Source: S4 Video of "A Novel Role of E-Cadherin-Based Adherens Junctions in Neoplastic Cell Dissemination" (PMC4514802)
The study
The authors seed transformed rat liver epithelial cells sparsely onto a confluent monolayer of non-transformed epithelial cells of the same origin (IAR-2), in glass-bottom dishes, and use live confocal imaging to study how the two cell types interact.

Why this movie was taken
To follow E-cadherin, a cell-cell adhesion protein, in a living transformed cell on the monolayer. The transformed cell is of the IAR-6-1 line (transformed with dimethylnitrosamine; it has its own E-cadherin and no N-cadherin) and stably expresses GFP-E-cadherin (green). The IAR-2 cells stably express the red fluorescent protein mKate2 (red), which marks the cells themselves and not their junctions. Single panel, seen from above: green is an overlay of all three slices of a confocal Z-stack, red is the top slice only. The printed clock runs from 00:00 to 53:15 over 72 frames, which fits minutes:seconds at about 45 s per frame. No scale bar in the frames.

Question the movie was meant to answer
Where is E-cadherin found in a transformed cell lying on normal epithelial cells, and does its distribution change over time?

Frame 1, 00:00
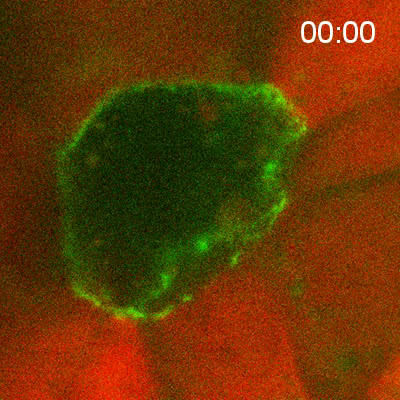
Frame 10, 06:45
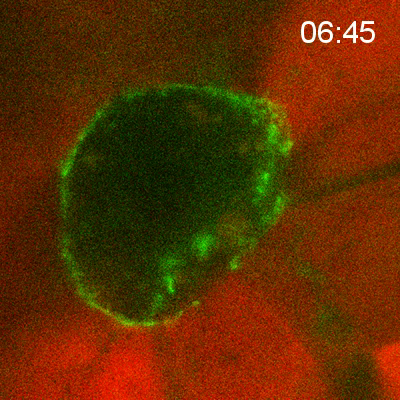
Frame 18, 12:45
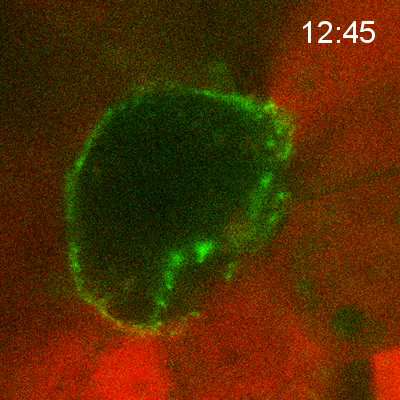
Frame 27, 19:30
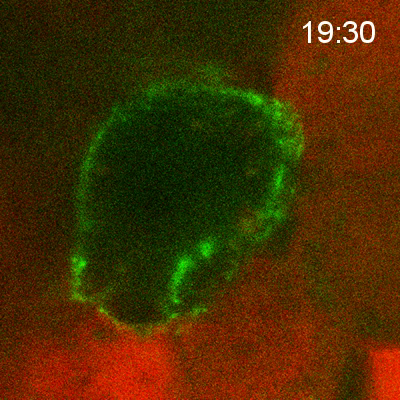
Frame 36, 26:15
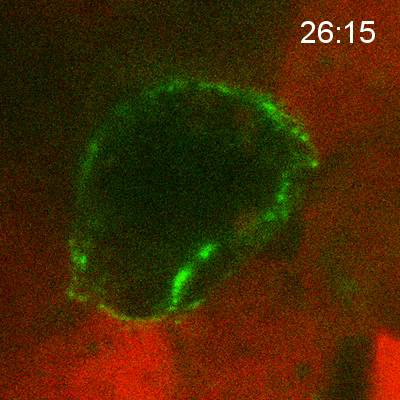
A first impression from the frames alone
Scattered E-cadherin clusters coarsen into one lasting plaque while its link to the rim and the basal rim weaken. The frames show separate inner clusters (00:00) becoming a beaded band (by 12:45), a bar (18:00), a continuous arc joined to a neighbouring cluster (about 28:30-30:00) and a compact, uniform plaque (53:15). From about 40:00 the arm that tied it to the basal rim thins to a trace, and the basal rim also looks weaker. Most other sites keep rearranging. E-cadherin is known to cluster by cis and trans binding and by actin anchorage. I infer a winner-take-all process, in which one actin-anchored contact gains cadherin as connected sites lose it. The alternative is independent loss at the rim and gain at the bar. A plaque this durable in a transformed cell contrasts with the unstable dots expected of this line.

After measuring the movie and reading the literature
E-cadherin patches merge into one lasting junction
In one tumour-like cell lying on normal cells, two patches of the adhesion protein E-cadherin draw together into a single bright junction about 4 micrometres long, as the paper already shows, and the film gives no good evidence that it grows by draining the sites connected to it.

Untested first: where the bar's protein comes from, whether actin anchors it, and whether a sloping membrane explains its brightening. The film is one overlay of three slices made with a non-linear blend, and no other movie shows this protein in a transformed cell (0 of 2 opened were usable).

What is seen, in one cell and one event, is clear. On the lower-right flank of a transformed rat liver cell, two patches of green E-cadherin approach and become a single bar about 4 um long. Its signal more than doubles in about 13 minutes, from 42 to 90 thousand units, then reaches 111 and ends at 94. The cell as a whole dims by 28%, so relative to the cell the bar goes on growing until about 40 minutes, from 5% to 18% of its green, ending at 16%. The bar also narrows.

The first reader proposed that this junction wins by draining connected sites. The timing fits poorly. The link to the rim brightens from 8 to 19 while the bar is nearly level, and late on the link, rim and bar fall together, even after correction for the cell's dimming. The basal rim does lose 73% of its signal, 63% after correction, but most goes by 20 minutes rather than after 40, and it partly recovers between. In the first minutes rim loss could supply at most about 40% of the gain, so a small early contribution stays open. Correlations show no exchange, but that test is weak: even a planted full transfer gives only r of -0.35 to -0.50.

Two simpler ideas of mine also failed in part. Nearby diffuse signal does not fall while the bar doubles, and growth does not stop at 13 minutes once dimming is considered. Ordinary growth of a lateral junction, source unknown, is my choice at about 50%. A change of height or slope is the main rival at 35%, since red in the monolayer falls unevenly in the same minutes.

The paper already reports the main event. Its text says larger, more stable junctions at the sides could merge, citing this movie, and Fig 3C marks these two clusters becoming one. The lasting plaque is therefore no contradiction to the unstable dots at the leading edge. Earlier work on the same line shows clusters that grow and relocate. What is left as new is a set of numbers from one cell and a fading basal rim of unknown cause.

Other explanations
Shares are for the main cause of the bar's gain; best explanation 50%.
Geometry, a sloping flank turning edge-on or moving into a slice: 35%. For: narrowing; uneven red fall at the same time; box signal increases as if new membrane came into view. Against: visible fusion of two clusters. Not excludable from the overlay.
Drain of connected sites (first reader): 12%. Late phase is against it: bar, link and rim fall together, even after whole-cell normalisation (bar 145 -> 130, link 20 -> 11, rim 26 -> 16), and late block changes correlate positively (r 0.31 to 0.56). Mid phase against: link rises while bar is nearly level (frames 13-36). Early phase open: the rim loses 14-19 units while the bar gains about 48, so it could supply at most about a third to 40%; early r -0.05 to -0.34 on few blocks. The correlation test is weak: a planted full transfer gives only r -0.35 to -0.50, against -0.08 to 0.07 observed. 'Winner-take-all' is also weakened by 34-48 clusters persisting throughout.
Bleaching, clipping or display alone: 3%. The bar gains while the cell dims, and declipping is about 2%.

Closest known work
PMC4514802 (source, opened): same event in the same movie, and the same contrast between stable lateral junctions and short-lived dots. Left over: numbers for one cell, the rise and fall of the link, and the early basal-rim loss. PMC2779654 (opened): same IAR-6-1 line with GFP-E-cadherin; clusters grow, rearrange, relocate and are often disrupted; cells lie side by side on a substrate, not on a monolayer. PMC9299298 (opened): simulation of cadherin clustering in which actin-bound and free clusters compete for a limited cadherin pool; theory, so the competition idea itself is not new. PMC6756789 (abstract only): myosin II in junction formation.

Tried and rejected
Came out against my own first reading: (a) local gathering at constant total, since residual box signal does not fall early and the box total rises 12-51 with background choice; (b) constant content after 13 min, which fails after whole-cell normalisation (42 -> 89 -> 146 -> 130), and even raw signal rises to 111; (c) my 'planted late transfer' in a check shifted the late value by about +8, detectable, but covers the link only. Correlation test has low power. At 6-frame blocks a check gave link 0.28 and rim -0.30 (n=11).
Robustness: 25 path jitters of 3 px and a wider rim band keep the trends. Bleed-through: spatial red-green correlation outside the cell 0.0-0.24. Whole-cell normalisation assumes that whole-cell loss is bleaching or focus, which is unproved. Memory lead PMC2132880 could not be opened and is not used.

